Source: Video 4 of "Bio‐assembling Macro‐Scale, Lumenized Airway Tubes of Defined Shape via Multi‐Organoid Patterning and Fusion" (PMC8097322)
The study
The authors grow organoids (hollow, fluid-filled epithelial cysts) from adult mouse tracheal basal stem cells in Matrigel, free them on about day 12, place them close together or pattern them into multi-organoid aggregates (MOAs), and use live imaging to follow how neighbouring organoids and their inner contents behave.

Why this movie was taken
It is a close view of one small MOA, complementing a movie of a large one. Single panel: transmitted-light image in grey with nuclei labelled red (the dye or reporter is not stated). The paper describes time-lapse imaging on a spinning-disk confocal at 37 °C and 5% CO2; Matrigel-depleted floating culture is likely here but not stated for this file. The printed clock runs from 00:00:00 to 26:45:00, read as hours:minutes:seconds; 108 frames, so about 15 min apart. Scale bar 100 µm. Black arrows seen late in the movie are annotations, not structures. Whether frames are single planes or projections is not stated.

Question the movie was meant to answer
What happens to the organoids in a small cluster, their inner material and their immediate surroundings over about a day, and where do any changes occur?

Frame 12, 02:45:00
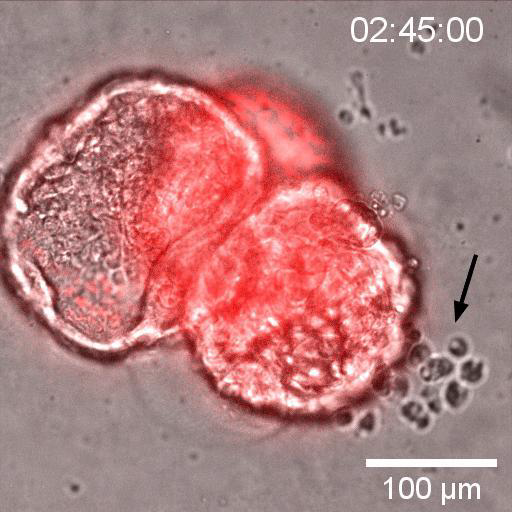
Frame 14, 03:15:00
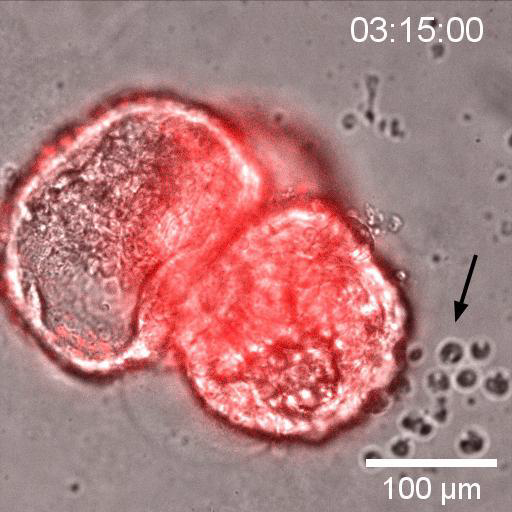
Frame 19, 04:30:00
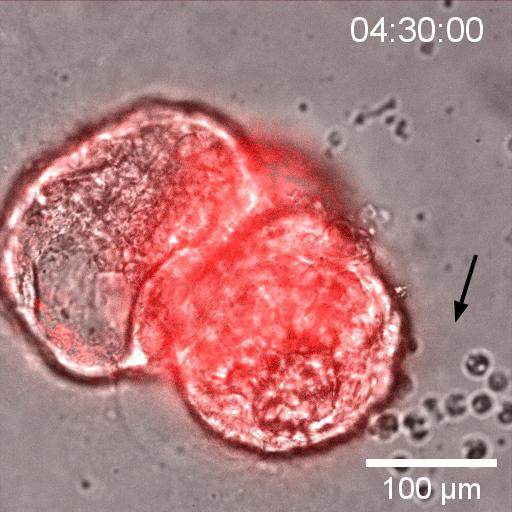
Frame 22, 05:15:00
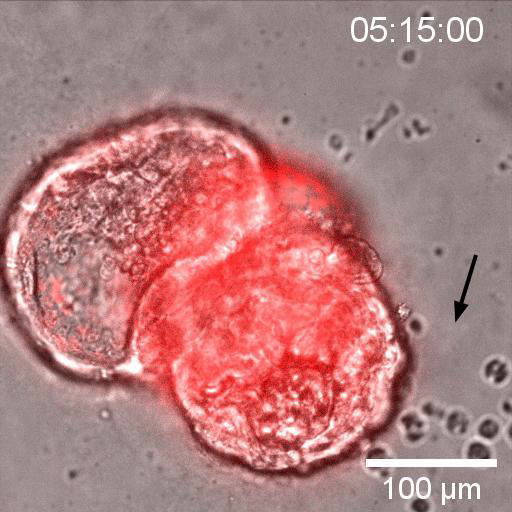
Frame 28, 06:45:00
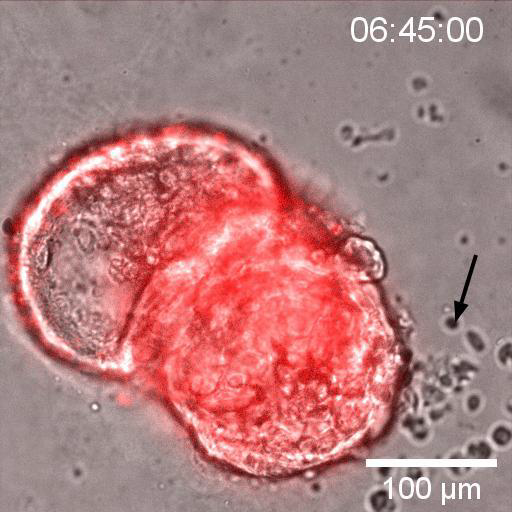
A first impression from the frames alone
Repeated expulsion at one stretch of wall without deflation of the emitting organoid. Seen: bodies appear against the same stretch at 02:45, at 06:15 and in steps from 07:15 to 08:15, each batch looking different (discrete round bodies, then a mixed plume, then a stringy attached tuft). The dense organoid barely changes size and its pocket stays full. Inference: a spot may open and reseal, or one persistent pore may let solids out while secretion replaces fluid. The change from loose bodies to stringy material could mean that loose cells leave first and mucus follows. Drift and regrouping explain some later changes, and no opening is resolved.

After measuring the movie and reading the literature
Airway organoid empties in bursts through one side
One dense mouse airway organoid sheds cells beside the same side of its wall in two clear bursts and some smaller additions, a start-and-stop emptying the paper already describes, and its steady size says nothing about resealing because the shed cells are under about 2% of its volume.

What could not be tested comes first. The movie resolves no opening, has no tracer or mucus stain, and is sampled every 15 minutes. Whether the wall reseals, stays open, or replaces lost fluid by secretion cannot be decided from it.

A hollow epithelial organoid that fuses with its neighbours has to lose the shed cells inside it. The dense organoid here appears to do so in bursts beside one stretch of wall. Among 41 frame steps two stand far above the rest: 02:45 and 06:15, with net near-wall gains of 782 and 450 against a typical scatter of 50. A third, at 07:30, is moderate. The 08:15 step named by the first reader is visible by eye but no larger than two later ones. Ground beside the upper wall is empty at 06:00 and filled at 06:15 while the organoid hardly moves, which argues against drift. The larger gains are centred over about 30 degrees of arc, so this is a stretch rather than a proven hole, and wall lower down is out of view later on.

The organoid's steady size is correct but uninformative. Its outline changes by about -6% at the first burst, near my tracing error, then grows. At later bursts the whole aggregate changes by under 0.5%, within ordinary scatter of 0.8%. A dozen cells should shrink the outline by only about 0.3-1.1%. The order 'cells first, mucus later' is weak, since round cells still leave in the third batch beside the bright strand.

The neighbour does deflate. The clear cyst loses 30% of its area in the step of the first burst. Against a causal link, an earlier 17% fall released nothing here, the second burst came without deflation, and in Video S3 the clear lumen shrank by 44% before the clump there grew at all. It is one coincidence.

The source paper already reports the main behaviour: intermittent 'start and stop' release at local rupture sites, for hours to days at one site, explained by pressure equalisation, with stepped curves for 30 sites. Its legend names two release sites in this movie, and a supplement shows released matter retained in agarose. Rupture and collapse are known in pancreas organoids, and fixed rupture places in Hydra.

I judge intermittent release beside one stretch real in this one organoid and already in print, the absence of deflation uninformative, and the mechanism undecided.

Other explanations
(1) Later batches are earlier cells drifting or gathering: about 10% for frame 26 (empty field 15 min before); about 40% for the frame 34 step, which is not distinct by measurement. (2) Cells on the dish uncovered as the organoid moved: the wall moved about 25-30 px left between frames 11 and 12, so inner bodies could have been hidden, but outer ones at x 455-480 lie on ground that was clean; about 10-15% for batch 1 as a whole. Registration to the dish failed (scores 0.28-0.48). (3) Lasting pore versus resealing: undecided, no test. (4) Mucus last: about 15%, unstained and round cells still leave. (5) Burst 1 driven by the neighbouring cyst's collapse: about 15%. For: same 15-min step. Against: the earlier 17% fall released no bodies here; burst 2 had no whole-aggregate deflation; in S3 the clear lumen fell 44% from frame 3 to 5 while the clump did not grow (9.6 to 8.3 x10^3 px2), growing only at frame 6. (6) Outer-wall cells rather than luminal ones: about 10%; bodies have near-background red at frames 12 and 26 (16-19), though two of three at frame 34 read 29-35 beside the glowing wall, against about 120 in tissue and 24-27 in cyst debris. Focus and glow make this weak evidence.

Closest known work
Nearest: PMC8097322 (opened; the source): same movie and same intermittent single-site release. Left over: emitter size at each burst (uninformative), batch appearance (unstained), neighbour's collapse at burst 1 (one event). PMC7903752 (opened, passages): pancreas organoids inflate and suddenly collapse, modelled as rupture with liquid outflow; no repeated cell expulsion at one site in those passages. PMC11925399 (opened, passages): in regenerating Hydra spheroids rupture holes form exclusively at actin foci, mainly the future head; differs in organism and resolves the hole. PMC12238380 and PMC11269295: seen in search only, not opened.

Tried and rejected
Automatic masks failed before about frame 13 (pale cyst) and included debris; those values were discarded. Template registration of the dish failed. An earlier version of this report leaned on S3 as a coincidence; measured, the collapse starts before the clump grows, so that was cut back. Outlines, organoid centres and S3 polygons are hand-set, once, unblinded; S3's cyst is cut by the frame. Lower wall is out of view after about frame 20. Literature search covers titles and abstracts of open papers only.

